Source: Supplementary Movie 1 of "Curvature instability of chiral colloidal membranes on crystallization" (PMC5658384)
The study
The authors use purified filamentous M13KO7 virus, a chiral rod 1.2 µm long and 6.6 nm wide, as a building block. In the presence of the non-adsorbing polymer polyethylene glycol (PEG 35k), the rods line up side by side and assemble into flat-lying sheets one rod length thick, called colloidal membranes. The study asks how the state of these sheets depends on conditions such as polymer concentration and temperature. There are no cells in the sample.

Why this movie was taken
It is part of the basic description of the membranes. It shows membranes assembled at 20 mg/ml PEG and at 25 mg/ml PEG (a related figure legend gives 24). The first and last frames appear to come from these two samples in turn, not from one membrane followed over time; this is inferred from the description. Imaging appears to be differential interference contrast, without fluorescent label, so grey shading reflects optical relief, not a marker. The printed clock reads 00:00 at first and 01:00 at last, probably min:s, and may restart between samples. Scale bar 10 µm.

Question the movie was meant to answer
How do the outline, edge and interior of a membrane look and move over time at each polymer concentration?

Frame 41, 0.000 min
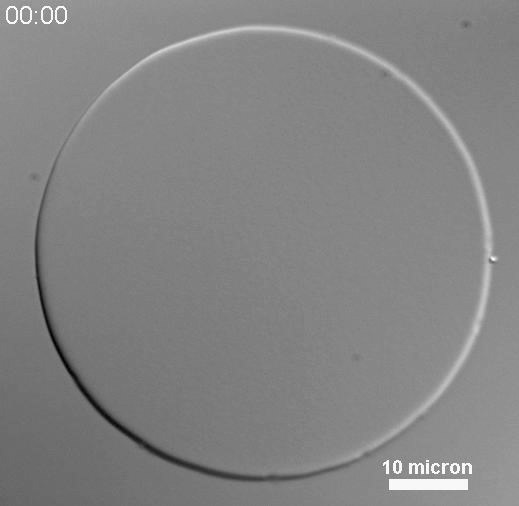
Millions of M13KO7 virus rods have packed side by side into a sheet one rod length (about 1.2 µm) thick, seen here face-on, so the rods in its interior should stand roughly along our line of sight. PEG coils drive this assembly without sticking to the virus: rods that pack closely free up volume for the polymer, whose osmotic pressure then holds them together. More PEG means stronger effective attraction and tighter packing. Rods at the rim are exposed to polymer, and that costs free energy, giving the sheet a line tension. In related virus membranes, chiral rods twist near the edge, which rounds the rim and lowers this cost.

This membrane, which the movie's opening card labels fluid at 20 mg/ml PEG, is a nearly perfect disc about 57 µm across, with a smooth, continuous edge and no corners or facets. Its interior shows no resolvable grain boundaries, cracks or ridges, which suggests uniform thickness and packing; the opposite shading across the rim is just optical relief. A round outline is what line tension produces when rods can slide past one another, so it fits the label, though one still frame cannot show flow. The comparison will test whether stronger depletion at higher PEG changes the outline, edge and interior.

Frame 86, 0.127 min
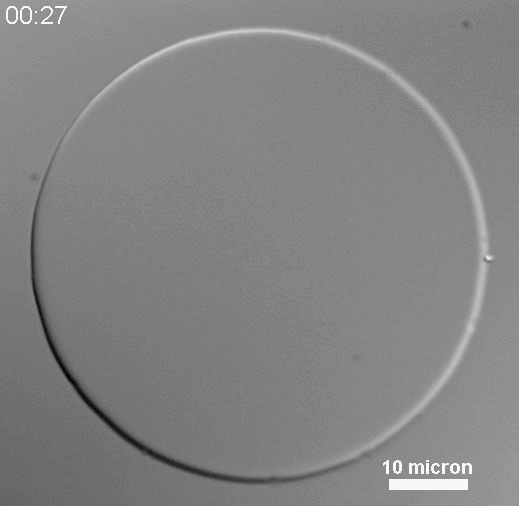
The membrane stays at its preferred shape while thermal motion ruffles its edge. Over about 27 s on the printed clock, shallow flattenings and bulges along the rim come and go within seconds, usually by about 0.05 µm and at most by about 0.3 µm. For example, the arc beside the top of the disc starts slightly flattened and is rounder now, but no lasting corner or protrusion forms. The diameter holds at about 57 µm, so there is no sign of net gain or loss of rods.

Brownian kicks from the solvent probably displace the rim, while line tension, and perhaps edge stiffness from the twisted rods, pull it back. Such undulations fit a fluid sheet but do not prove it, because the featureless interior offers no tracer of rod flow. The bright particle on the flank moves about 0.6 µm with the whole disc, which is drift. Fainter specks do slide along the edge: one on the opposite flank runs about 2.5 µm one way in some 6 s and then most of the way back, and two near the lower rim shift in opposite senses. The rim can therefore carry small objects along it, whether or not the rods flow with them.

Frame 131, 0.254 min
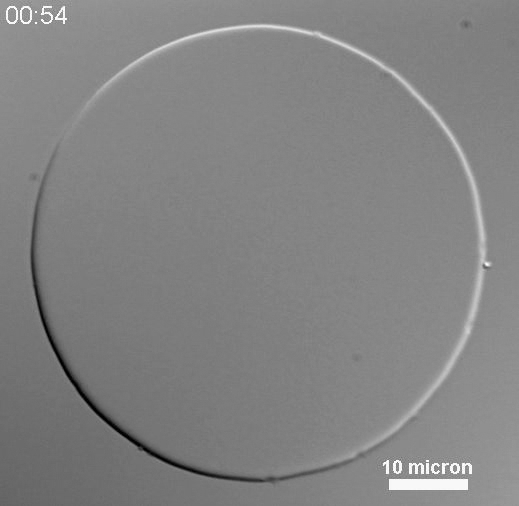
Specks go on sliding independently along the rim, which strengthens the case that the edge of this membrane is mobile. Between 00:27 and 00:54 the one beside the top slides about 1 µm one way round the disc, while the bright particle on the flank, until now nearly still, slides about 1 µm the other way, and specks near the bottom move less. Neither rigid drift nor rotation of the whole disc would carry them in opposite senses. They may be particles or local packing defects trapped at the edge; if they only cling to the surface, their sliding says less about flow of the rods themselves.

The rim still bulges and flattens gently, notably on the upper flank, but no facet persists. With the diameter still near 57 µm, line tension probably keeps restoring the circle without measurable gain or loss of rods. The thinner rim reflects sharper focus, not a change in edge structure.

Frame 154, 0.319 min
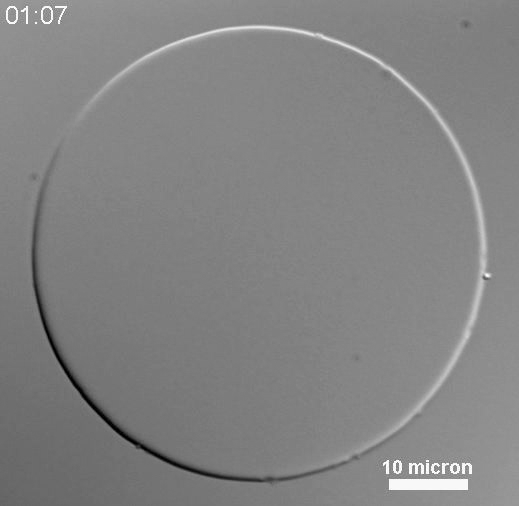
The membrane edge keeps letting its attached specks wander independently, which extends the evidence for a mobile rim. Between 00:54 and 01:07 the flank particle creeps about 1.4 µm along the edge in small steps, while the speck beside the top stays almost in place. The lower-left speck slides nearly 1 µm and then comes most of the way back. That reversal, while the flank particle keeps going, argues against rotation of the disc or a steady current around the rim. It looks more like Brownian diffusion along the edge, though the tracks are too short to test this and still cannot separate sliding on the rod layer from flow within it.

Shallow bends along the lower-left arc form and relax within seconds, so the rim remains flexible. The outline stays round at about 57 µm. The faint interior spot keeps a fixed position, as do the spots outside the disc, so it is probably dirt in the optics or chamber, not a tracer of interior rods.

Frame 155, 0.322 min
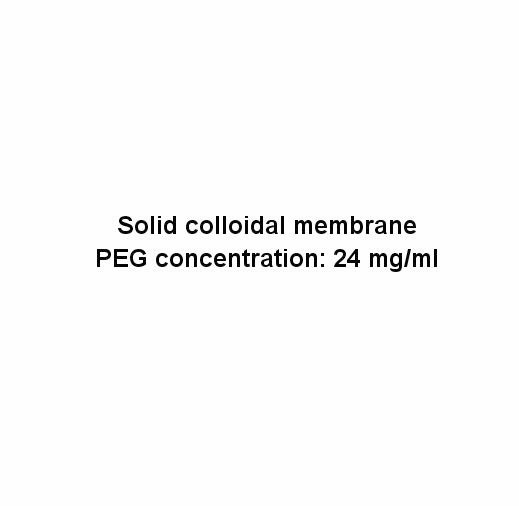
No membrane is in view here: the movie leaves the disc and introduces a separate sample, labelled a solid colloidal membrane at 24 mg/ml PEG. The round membrane was therefore not seen to freeze or dissolve, and the two sheets have to be compared as different assemblies. The card gives the authors' classification, not yet evidence from the rods themselves. The disc with the mobile, flexible rim carried the matching label of fluid at 20 mg/ml, and its edge behaved as that label predicts.

The rods are the same, so the proposed difference is polymer osmotic pressure. At 24 mg/ml it should squeeze neighbouring viruses closer together, probably until each is caged by its neighbours in an ordered lattice and can no longer slide past them. Line tension would still act on the rim, but a sheet that resists shear could not easily flow into a circle. If so, the next frames should show straight or angular edges, weaker rim undulations, and perhaps grain boundaries or cracks inside.

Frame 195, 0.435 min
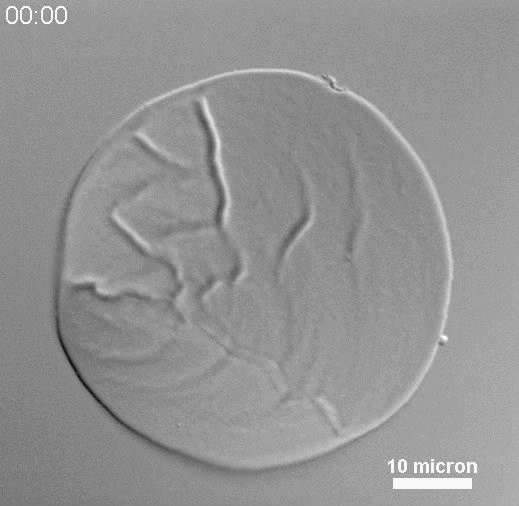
The virus rods in this separate 24 mg/ml sheet hold defects that the fluid disc lacked, as expected if close packing stops neighbours sliding past one another to heal them. Kinked, branching lines cross the interior. Some end inside the sheet, and one broken seam runs from the left rim almost to the lower right rim, where it is double: a straight diagonal strand with a bent strand and short spur beside it. Paired light and dark flanks show abrupt changes in height or packing, but cannot tell ridges from grooves. The lines are probably domain walls, folds or cracks. In two other membranes of this study filmed while they solidified, crystals growing from separate nuclei met and left ridges much like these, and even a single growing crystal creased. Walls between crystals are therefore a likelier source of the seam than a merger of sheets.

The outline, about 50 µm across, is rounder than I predicted: it has flattened stretches and a blunt bend, but no sharp facets. Line tension may have rounded it before the rods locked, or rim rods may remain more mobile. The clock restarts here, so one still cannot prove solidity; that requires these lines to persist.

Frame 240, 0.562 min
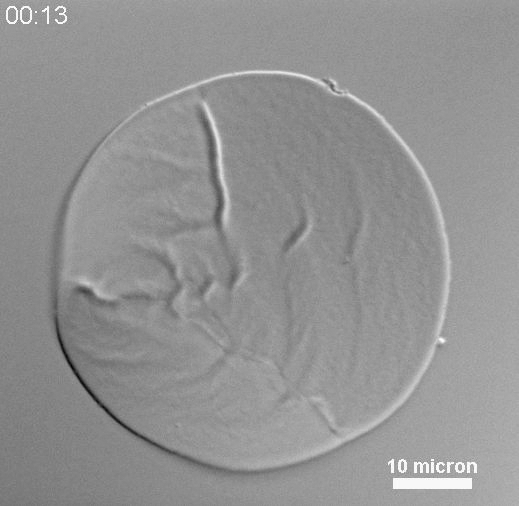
The 24 mg/ml sheet is relaxing part of its relief while its edge lies almost still, as a sheet that resists shear should. Its rim ripples by only about 0.01 µm over a few seconds, several times less than the fluid disc's rim, and its flattened stretches stay. The loss of some interior lines does not argue against solidity: such a sheet can store uneven stress as wrinkles and flatten as that stress is released, so these lines are probably folds or buckles rather than fixed boundaries.

The short upper-left crease largely fades within about 4 s. The angled crease below it then loses its outer tip, receding about 5 µm toward the central junction, while the crease right of centre shortens from both ends and the left seam loses fine kinks. Most of the upper-left fading comes while focus is steady, so defocus is not the cause.

The long ridge and the seam's route hold, perhaps pinned by packing defects. The fine grain of the interior also flickers from frame to frame more than the background does, which the smooth fluid disc did not show; rods tilting and protruding in place could do this without sliding past one another. The spacing of two rim markers changes by about 0.3 µm, too little and over too short a time to compare with the fluid disc's specks.

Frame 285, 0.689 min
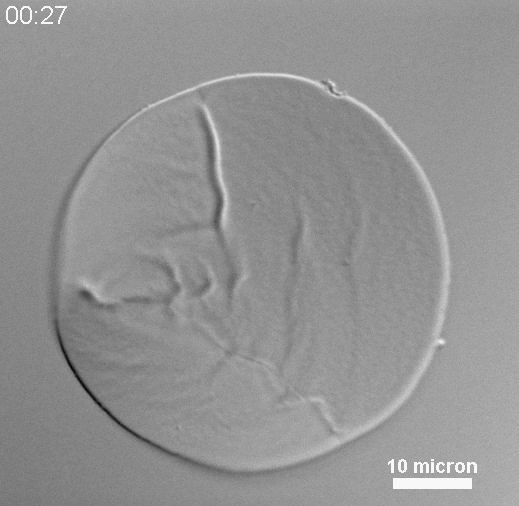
The 24 mg/ml sheet is still relaxing its weaker folds around a framework that does not move, which is how a solid membrane carrying uneven stress should behave. The short oblique crease right of centre swings upright by about 25°, roughly half of it in the first 5 s, then weakens and joins the faint line below it. It stays weak when the rim returns to sharp focus, so this is a real change in relief. A crease that can turn is probably a buckle rather than a fixed boundary between packed patches. The small kinked crease by the seam also rounds into an arc.

The long ridge keeps its length of about 16 µm and its bends, and the seam keeps its route, so the rods there are probably locked in place or pinned by defects. The flattened rim beside the ridge also persists, whereas the fluid disc erased similar flattenings within seconds. The spacing of the two rim markers changes by only about 0.1 µm. Line tension therefore seems unable to round this outline on this timescale, even if single rods at the very edge stay mobile, as the authors report from labelled rods in another solid sheet of this study.

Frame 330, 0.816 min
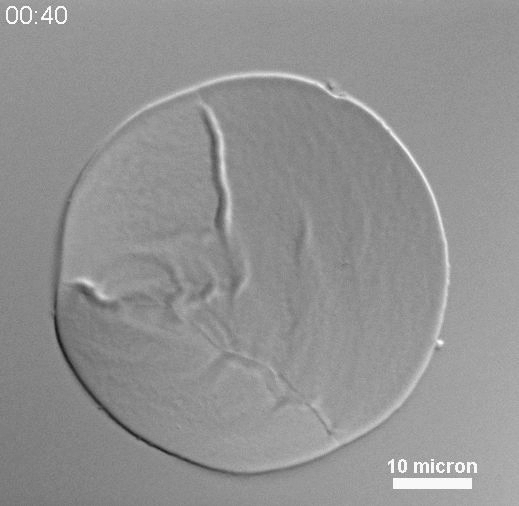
The 24 mg/ml sheet has now shed most of its weak folds and keeps the rest of its relief in place, as expected once the stress that can be released by bending has mostly gone. The crease right of centre goes on weakening slowly. The upper-left creases stay gone, and the small arc beside the seam junction keeps its position.

Several apparent changes come from refocusing near 00:31 and 00:35. The cross-crease at the base of the long ridge becomes fainter and the seam's left ridge seems to reach closer to the rim, mostly in steps at those moments. Near the lower-right rim the straight diagonal of the seam looks darker and its bent neighbour less stepped, but both strands were there from the start, so the seam has neither slipped nor changed route.

Rods caged by their neighbours would hold such a seam in place, whether it is a wall between crystals or a pinned fold. The long ridge holds its length and bends, and the rim markers stay within about 0.2 µm of each other's earlier spacing and direction. Together with a rim that still does not ripple visibly, this favours a solid-like sheet.

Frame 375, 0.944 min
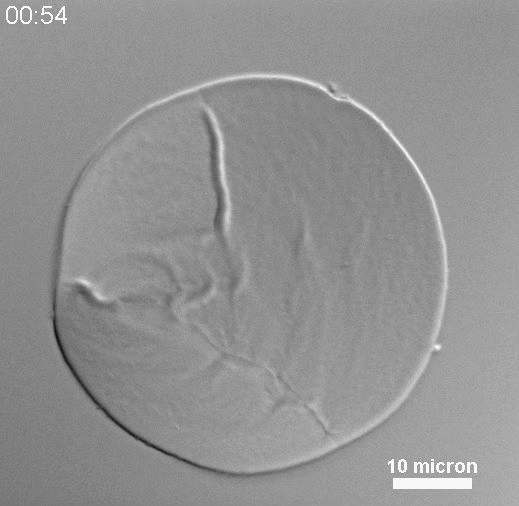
The 24 mg/ml sheet holds nearly all of its relief while it turns slowly as one body, so caged rods seem to keep the whole pattern fixed on this timescale. The hook beside the seam junction, the paired lines leading from it and the lower seam dim and return as the focus drifts and is corrected. At equal focus they look the same as 13 s earlier. The crease right of centre is the exception: its contrast drops by roughly a quarter even at equal focus, so a shallow buckle there is probably still flattening as stored stress drains slowly.

The long ridge keeps its length and bends, and both strands of the lower seam keep their routes. The two rim markers turn about 1° relative to each other's line of sight, but their separation changes by only about 0.1 µm. That, with a similar slight turn of the long ridge, fits the sheet rotating nearly as one body, unlike the fluid disc's specks, which slid independently.

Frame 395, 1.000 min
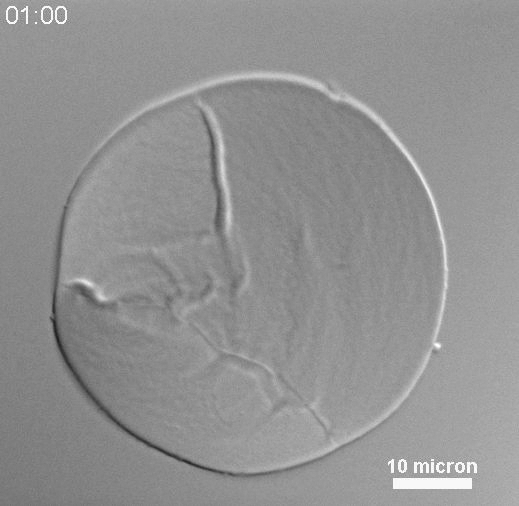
The 24 mg/ml sheet ends the minute with its outline and larger relief unchanged, as expected if its rods cannot flow past one another. In the last seconds the curved fold above the seam junction loses its upper limb and looks more like a straight oblique crease, and the bent strand beside the lower seam stands out more strongly. Both changes come mainly with a focus step near 00:59. Just before it, the fold still had the shape it had held for about 17 s, so this is not good evidence that stress has shifted between buckles.

The long ridge stays about 16 to 17 µm long, and the rim markers hardly shift relative to each other. The rim still shows no resolvable ripple, and its flattened stretches remain. Persistent ridges, flattened edges and a quiet rim fit rods caged by their neighbours, unlike the fluid disc's smooth interior and mobile edge. What relaxed was shallow creasing, most of it early, so the sheet probably settles by bending rather than by flow. One minute cannot exclude slower flow.

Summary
M13KO7 rods pack side by side into sheets one rod thick because close packing gives PEG more free volume. Rods exposed at the rim cost free energy, so the rim carries line tension. The movie compares two separate sheets.

The disc labelled fluid at 20 mg/ml (0.000–0.319 min; clock 00:00–01:07) stayed round, smooth and about 57 µm wide. Its rim rippled by about 0.05 µm and relaxed within seconds, while specks slid independently along it by 1 µm or more, fitting a fluid edge.

The second sheet (0.435–1.000 min; clock 00:00–01:00), labelled solid at 24 mg/ml, was about 50 µm wide, with flattened rim stretches and a creased interior. Its rim rippled several times less, while its fine interior grain flickered. The upper-left creases had mostly faded by 0.562 min, a crease right of centre turned and kept weakening, and most later changes were due to refocusing. The long ridge and seam persisted, and the spacing of two rim markers changed by under 0.5 µm. Higher osmotic pressure probably cages the rods, so stress is relieved by bending rather than flow. Neither sheet measurably grew or shrank.

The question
The movie answers this well for outline, edge and relief. At 20 mg/ml, the disc is round and featureless and its rim fluctuates (0.000 and 0.319 min). At 24 mg/ml, flattened edges, the long ridge and the seam last the full minute on a rim without resolvable ripple, while weak creases fade (0.435, 0.562 and 1.000 min).

Fluidity and solidity of the interior are only inferred here. The fluid interior offers no tracer, rod order is not resolved, and the words "fluid" and "solid" come from the title cards. The authors' film of labelled rods in another membrane supports them: by their account, rods diffuse in the fluid state and stop in the bulk of the solid but not at its edge. That solid was reached by cooling, not by adding PEG. One sheet per condition, different histories and one minute of recording cannot isolate the effect of PEG or exclude slow flow. No transition was seen.

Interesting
1. The long ridge and the two seam arms divide the solid sheet into three sectors, and the rim is flattened or bent near all three outer ends. Crystals grown from about three nuclei may have met there, because other membranes of this study show ridges forming where such crystals meet. Confidence is moderate: a single growing crystal also creased, and merging of sheets is not excluded. Filming this sheet's solidification, or mapping lattice orientation across the ridges, would test it.

2. Weak creases fade or turn, mostly early, while the long ridge and seam persist, so some relief may be elastic buckling and some pinned by packing defects. I am fairly confident that the two kinds behave differently, less so of the cause. Height mapping through focus, with sparsely labelled rods, could separate folds from walls between crystals, and would remove the focus steps that mimic changes here.

3. Specks on the fluid rim move in opposite senses, and some reverse. They may diffuse along a twisted edge, or report rod flow there. Independent motion is fairly certain, but its mechanism is not. Tracking many specks alongside fluorescent rim rods, across PEG concentrations, would distinguish these, and would show whether a solid sheet's edge stays mobile.

